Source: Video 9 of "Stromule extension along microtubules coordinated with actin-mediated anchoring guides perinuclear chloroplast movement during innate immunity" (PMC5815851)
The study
The authors use live confocal microscopy of leaf epidermal pavement cells of the plant Nicotiana benthamiana to study stromules, thin stroma-filled tubes that emanate from chloroplasts, and to ask how microtubules and actin filaments relate to stromules and to chloroplast position.

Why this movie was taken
To view all three structures at once in the same cell. The plant is a transgenic line expressing GFP-TUA6, which marks microtubules (yellow). Lifeact-TagRFP, marking actin filaments (magenta), and NRIP1(cTP)-TagBFP, marking the chloroplast stroma including stromules (cyan), are expressed transiently. No inhibitor or immune trigger is mentioned for this movie. Single merged panel; each image is a maximum intensity projection of a confocal z-stack. The caption gives 16 time points, 24.5 s apart, shown at 4 frames/s; the file seems to hold about 31 distinct frames, so exact timing is unsure, and no clock is printed. Scale bar 2 µm.

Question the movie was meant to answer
How do the shape and position of a chloroplast and its stromule change over time, if at all, and how do they relate to the microtubules and actin filaments around them?

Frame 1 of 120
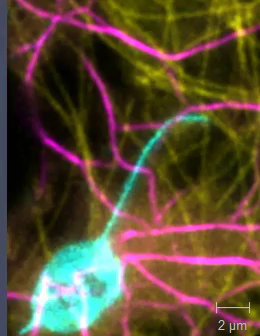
A pavement cell keeps its chloroplasts in a thin layer of cytoplasm pressed against the wall by the vacuole, among cortical microtubules and actin bundles. A chloroplast can push or pull its envelope out into a stromule, a membrane tube filled with stroma. Other work implicates both microtubules and actin-myosin in shaping stromules and positioning chloroplasts. Imaging all three together tests which filaments a stromule follows, where it may be held, and whether the chloroplast body moves with it.

At the start, one chloroplast about 5 by 7 µm already has a stromule a little over 10 µm long. NRIP1(cTP)-TagBFP fills both, and darker patches in the body are probably thylakoids or starch excluding the stromal marker. The body tapers into the stromule base, as if the envelope is under tension there, and a short second projection leaves the opposite side. The shaft runs with only a gentle bow across two Lifeact-labelled actin filaments, then bends close to a third, a possible attachment point. Actin also crosses or borders the body, and thick bundles end beside the stromule base. GFP-TUA6 microtubules form a finer mesh around the shaft and tip, but no single track is clear. Because this is a projection, crossings need not be contacts, and one frame cannot show whether the stromule is growing, retracting or stationary.

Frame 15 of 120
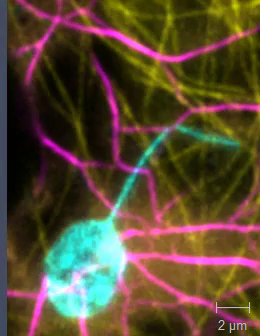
The stromule grows at its tip while the chloroplast body follows in the same general direction, so total stromule length stays between 10 and 11 µm. Past the bend, the tube lengthens from under 2 µm to about 4 µm, while the stretch between body and bend shortens by nearly 2 µm as the body advances about 1.2 µm. The rear projection is gone, probably drawn back into the body, which has become rounder.

The bend sharpens but stays close to the same actin junction, strengthening the idea that the tube is held there. The body could then be pulled toward that anchor by envelope tension, although motors or cytoplasmic flow could also push it. The Lifeact network barely moves: the body slides past filaments that used to overlap its trailing edge, so it is not simply carried by a drifting mesh.

The extending segment leaves the actin, and its tip comes to an oblique GFP-TUA6 microtubule. In the latest step the tip shifts about 1 µm along that microtubule's line, while the shaft behind it lies at an angle to the microtubule and shows no GFP-TUA6 along its length. This is what a tip carried on a microtubule, with the rest of the tube free, would look like, though a projection cannot prove contact.

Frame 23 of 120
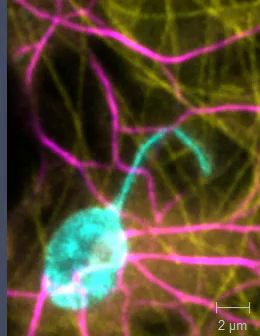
The stromule's free end lets go of its earlier course and swings about 2.5-3 µm toward the chloroplast's side of the bend, while the bend itself stays at the same actin junction. The outer segment curves, shortens slightly (from about 4 to 3.5 µm) and thickens at its tip. The tip has left the oblique GFP-TUA6 microtubule it had met and now lies beside another, which was already present and continues beyond the tip. That looks like detachment from one microtubule, partial recoil, and perhaps capture by the next, although no track matches the whole curve. The fixed bend strengthens the case for an actin-associated anchor.

The body advances another 0.5 µm or so toward that bend, past Lifeact filaments that hardly move. The stretch between body and bend bows somewhat more than it just did, by about 0.6 µm instead of 0.4 µm, but no more than at the start. The tube therefore cannot be called slack, and the bow does not decide between envelope tension pulling the body and actin-myosin force or cytoplasmic flow pushing it; a side attachment could also bow a tube still under tension.

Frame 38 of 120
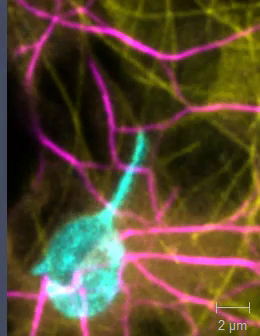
The stromule retracts, and the hold at its bend proves temporary. The outer segment first shortens from about 3.5 to 2.5 µm with the bend still in place. Then, within one recorded step, the bend and outer segment disappear, leaving a single tube about 5 µm long, roughly half its earlier length. It is thicker and brighter, as expected if membrane and stroma are packed into a shorter tube. Its tip stops at the same thin Lifeact filament, almost 2 µm from the old bend, so it may have slipped along the actin or been caught again.

Before this release, the body had already backed away by about 0.3 µm and put out a new projection at its rear, near an actin bundle. A rearward pull may therefore have loaded the anchor until it failed. The body backs up only another 0.2 µm afterwards, so other contacts, perhaps the actin around it, probably hold it.

Microtubule loss is a real alternative. Just before the release the outer tip still lay beside a GFP-TUA6 microtubule, and in the step when the tube lets go that microtubule is no longer visible. Whether it depolymerised first or left the imaged depth cannot be told at this frame rate.

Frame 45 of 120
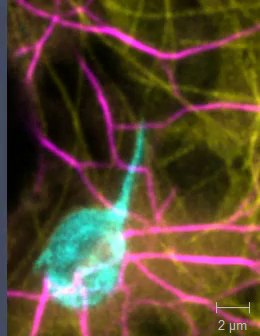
The chloroplast reverses its retreat: the body moves about 0.5 µm back toward its stromule, and the stromule tip advances by a similar distance. Tube length therefore stays near 5 µm. The tube becomes thinner, dimmer and tapered at its tip, so some of the stroma packed in during retraction has probably flowed back into the body. Renewed tension could also narrow it.

The tip now reaches slightly beyond the thin Lifeact filament where it had stopped, so that filament was not a firm end stop. It may still hold the tube from the side, or only cross it in projection. The stromule's base shifts by roughly 0.5 µm along the body's edge, staying beside another actin filament and straightening the tube. The nearby actin again moves much less than the body, while the rear projection persists but becomes fainter and blunter. Faint GFP-TUA6 microtubules lie near the tip, but none clearly explains its small advance.

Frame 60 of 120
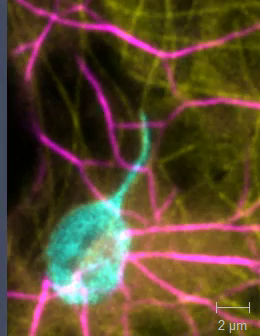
The stromule extends again, now with its outer half lying along a microtubule, the clearest sign so far of a microtubule track. The tip advances to almost 1 µm beyond the thin Lifeact filament, lengthening the tube from about 5 to 6 µm, and the outer segment curves; the tip then holds its position. GFP-TUA6 signal, absent from the tube before, now overlaps the whole outer half at nearly twice the level beside it, while the inner half has none. The signal continues beyond the tip as a faint filament on the same line, which becomes clearer by the end. The tip may be moving along this microtubule by a motor or by attachment to its growing end, though a microtubule lying above or below the tube would look similar in projection.

The inner half leans at a different angle, and the change in direction begins near the lower actin filament it crosses. Actin may hold the tube from the side there while the microtubule sets the outer course.

The rear projection persists through the tip's advance, then disappears as the body shifts about 0.25 µm forward. Release of that rear hold probably let the body follow, while the surrounding actin again barely moves.

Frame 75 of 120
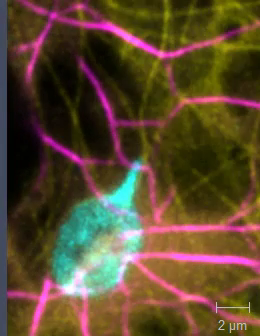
The stromule collapses back from its tip, and its microtubule track is left behind. Within one recorded step the tip withdraws about 2.5 µm, and the tube shortens from about 6 to 3 µm. A GFP-TUA6 filament still traces the curve the outer half occupied, continuous with the part once seen beyond the tip. This strengthens the case for a track and makes its depolymerisation an unlikely cause. The stromule more likely lost its grip on an intact microtubule, by motor or linker release, and recoiled.

Retraction slows at the lower actin filament where the tube used to change direction. A short stub beyond it then shrinks back to the crossing, consistent with actin holding the tube there. Behind it the tube swells into a bright cone, probably as membrane and stroma pack in.

The body does not recoil. It advances a little over 0.5 µm toward the held tip, mostly in the step when the tube collapses, sliding past the Lifeact filament across its front, which hardly moves. Pull from that actin-held tip or force on the body itself could drive this.

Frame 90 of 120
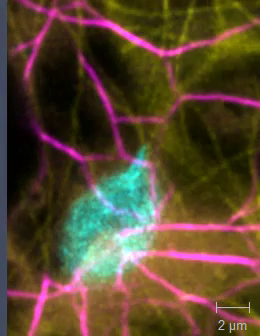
The chloroplast body now moves toward the point where its stromule was held. At first the body creeps forward only about 0.2 µm while the tip remains at the lower actin filament and the packed cone thins, its stroma probably draining into the body or its envelope being stretched. Then, within one recorded step, the body advances about 1.2 µm and absorbs most of the cone. Its front appears to lead and its rear to lag, but its margins are smeared while the actin stays sharp, so the chloroplast was probably moving during the z-stack and its stretched shape cannot be trusted.

Lifeact filaments hardly shift as the body slides past them, and its rear begins to draw away from an actin bundle it had overlapped. Loss of a rear hold, combined with pull from the actin-held tip, would explain the sudden advance. Actin-myosin force on the body or cytoplasmic flow remains possible.

A new stub reaches about 1 µm beyond the actin crossing, in line with the lower part of the GFP-TUA6 filament left by the earlier extension, so it may have re-engaged that track. The upper stretch of the filament fades, so less of the track now lies ahead. The actin site still seems to hold the tube without blocking its growth.

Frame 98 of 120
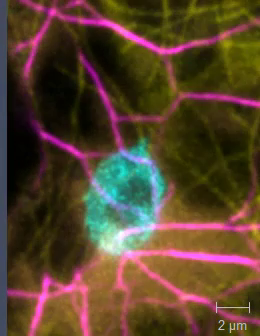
The chloroplast keeps moving, and this is its largest single advance: within one recorded step the body shifts about 1.7 µm, its rear by about 2 µm and its front by about 1 µm. With the step before, it has travelled nearly 3 µm in about 50 s with no pause seen between, so this is probably one continued movement. The rear margin leaves one actin bundle and now only borders another bundle junction, consistent with release of a remaining rear hold while the body is pulled or pushed forward.

The body reaches the actin crossing that had held its stromule and absorbs the cone. It bulges beneath or above the front Lifeact filament and past the filament along its side; both barely move, so they probably support or guide the body without blocking it.

The stub remains about 1 µm beyond the crossing, its tip advancing at most slightly, with faint GFP-TUA6 signal still ahead. That microtubule may hold the stub, but so little growth gives weak evidence that it pulls the whole body. The darker patches and margin are sharp again, so motion blur probably exaggerated the body's earlier stretched shape, and its apparent contraction need not be real.

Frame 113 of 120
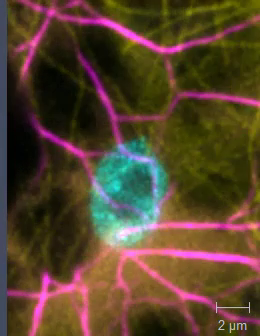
The chloroplast pauses for one recorded step, then creeps forward again and takes its stromule almost fully back into the body. In the second step the whole body advances about 0.5 µm: the rear margin moves about 0.6 µm and opens a small gap from the actin junction it had bordered, so that junction is no longer a likely rear hold, while the front moves about 0.3 µm further beyond the Lifeact filament and widens around the stub, whose tip hardly advances. The stub thus shortens mainly because the body runs up over it. The surrounding actin again barely moves, and filaments still overlap the body, so they could help keep it in place.

Beside the body, two crossing GFP-TUA6 microtubules give way to mottled signal. They may have depolymerised or moved out of the imaged depth; nearby actin stays sharp, which argues against a general loss of focus. Only faint GFP-TUA6 signal remains ahead of the stub, and the earlier track is now much weaker than when the stromule followed it. The stub does not regrow, which fits loss of a usable track but cannot prove it.

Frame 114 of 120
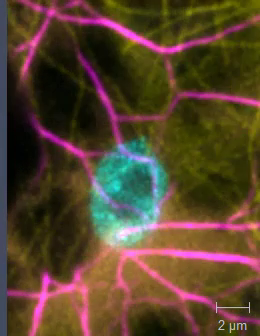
The chloroplast, its short stromule stub and the surrounding filaments show no detectable change. The stub still projects just past the front Lifeact filament, the rear margin keeps its small gap from the actin junction behind it, and the GFP-TUA6 signal beside the body has the same mottled pattern. The match extends to the fine texture of the stroma, so this is probably the same recorded time point shown again. It therefore cannot tell us whether the chloroplast has stopped moving or is firmly held by actin.

The open question remains whether the rounded body stays at this actin site and whether the stub grows out again along the faint microtubule signal ahead of it.

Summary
A chloroplast can extend its envelope into a stroma-filled stromule, which may grip the cytoskeleton, extend and let go. The file shows 16 distinct images, as the caption states, so at 24.5 s each it covers about 6 min.

At the start (frame 1, 0 min), a stromule just over 10 µm long bent beside an actin junction. Its tip lengthened to an oblique microtubule and then swung while the bend held (frames 15-23, about 1 min). The bend then released and the tube shortened to about 5 µm (frame 38, 2 min). It regrew along a line of GFP-TUA6 signal (frame 60, just over 3 min) and collapsed back to an actin crossing while that signal remained (frame 75, about 4 min). The chloroplast body then advanced nearly 3 µm in two consecutive recorded steps and absorbed most of the tube (frames 90-98, about 5 min). After a pause it crept another 0.5 µm, leaving a short stub at frames 113-114 (about 6 min). Actin filaments shifted by about 0.5 µm or less throughout.

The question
The movie answers the descriptive part clearly and the mechanism only partly. The stromule repeatedly extended, bent and retracted, and the body moved about 6 µm in the direction its stromule first pointed (compare frames 1 and 114). Actin lay beside sites where the tube bent or stopped (frames 1-23 and 75), consistent with anchoring. A microtubule aligned with the outer stromule at frame 60 and remained after retraction at frame 75, consistent with a track. Earlier, only the tip met a microtubule (frame 15).

The movie does not show which force moved the body. Projections cannot prove contact, there is no inhibitor, and only one chloroplast is followed. Frame 38 shows that an actin-associated hold can fail, though a microtubule beside the tip disappeared in the same step. By frame 114 the later track had faded too, so the stub's failure to regrow does not test it.

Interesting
1. Most of the body's late movement came in about 50 s, between slower creep and a pause (frames 83-105). It may be held at the rear under load until the hold releases. Confidence is fairly high for the sudden advance and low for the cause. Whether the front leads the rear is unsure, because the body is motion-blurred at frame 90. Faster volumetric imaging, with laser cutting of the stromule or rear actin, would test this.

2. The stromule collapsed while its apparent microtubule track persisted (frames 60-75). Loss of a motor or linker is more likely than depolymerisation. Confidence is moderate. A kinesin, KIS1, is reported to be needed for stromule formation in immune responses [PMC12608775]. Imaging a plus-end marker, and perturbing such kinesins, could separate motor transport from attachment to a growing end.

3. Actin that overlapped the body at first stayed behind as it left, and the body slid past other filaments at its new site (frames 1, 98 and 114). The network may act as a fixed scaffold with temporary contacts, rather than a cage carried along. Confidence is fairly high for the sliding and low for the contacts. Super-resolution imaging, and local actin disruption or myosin inhibition, would test this.

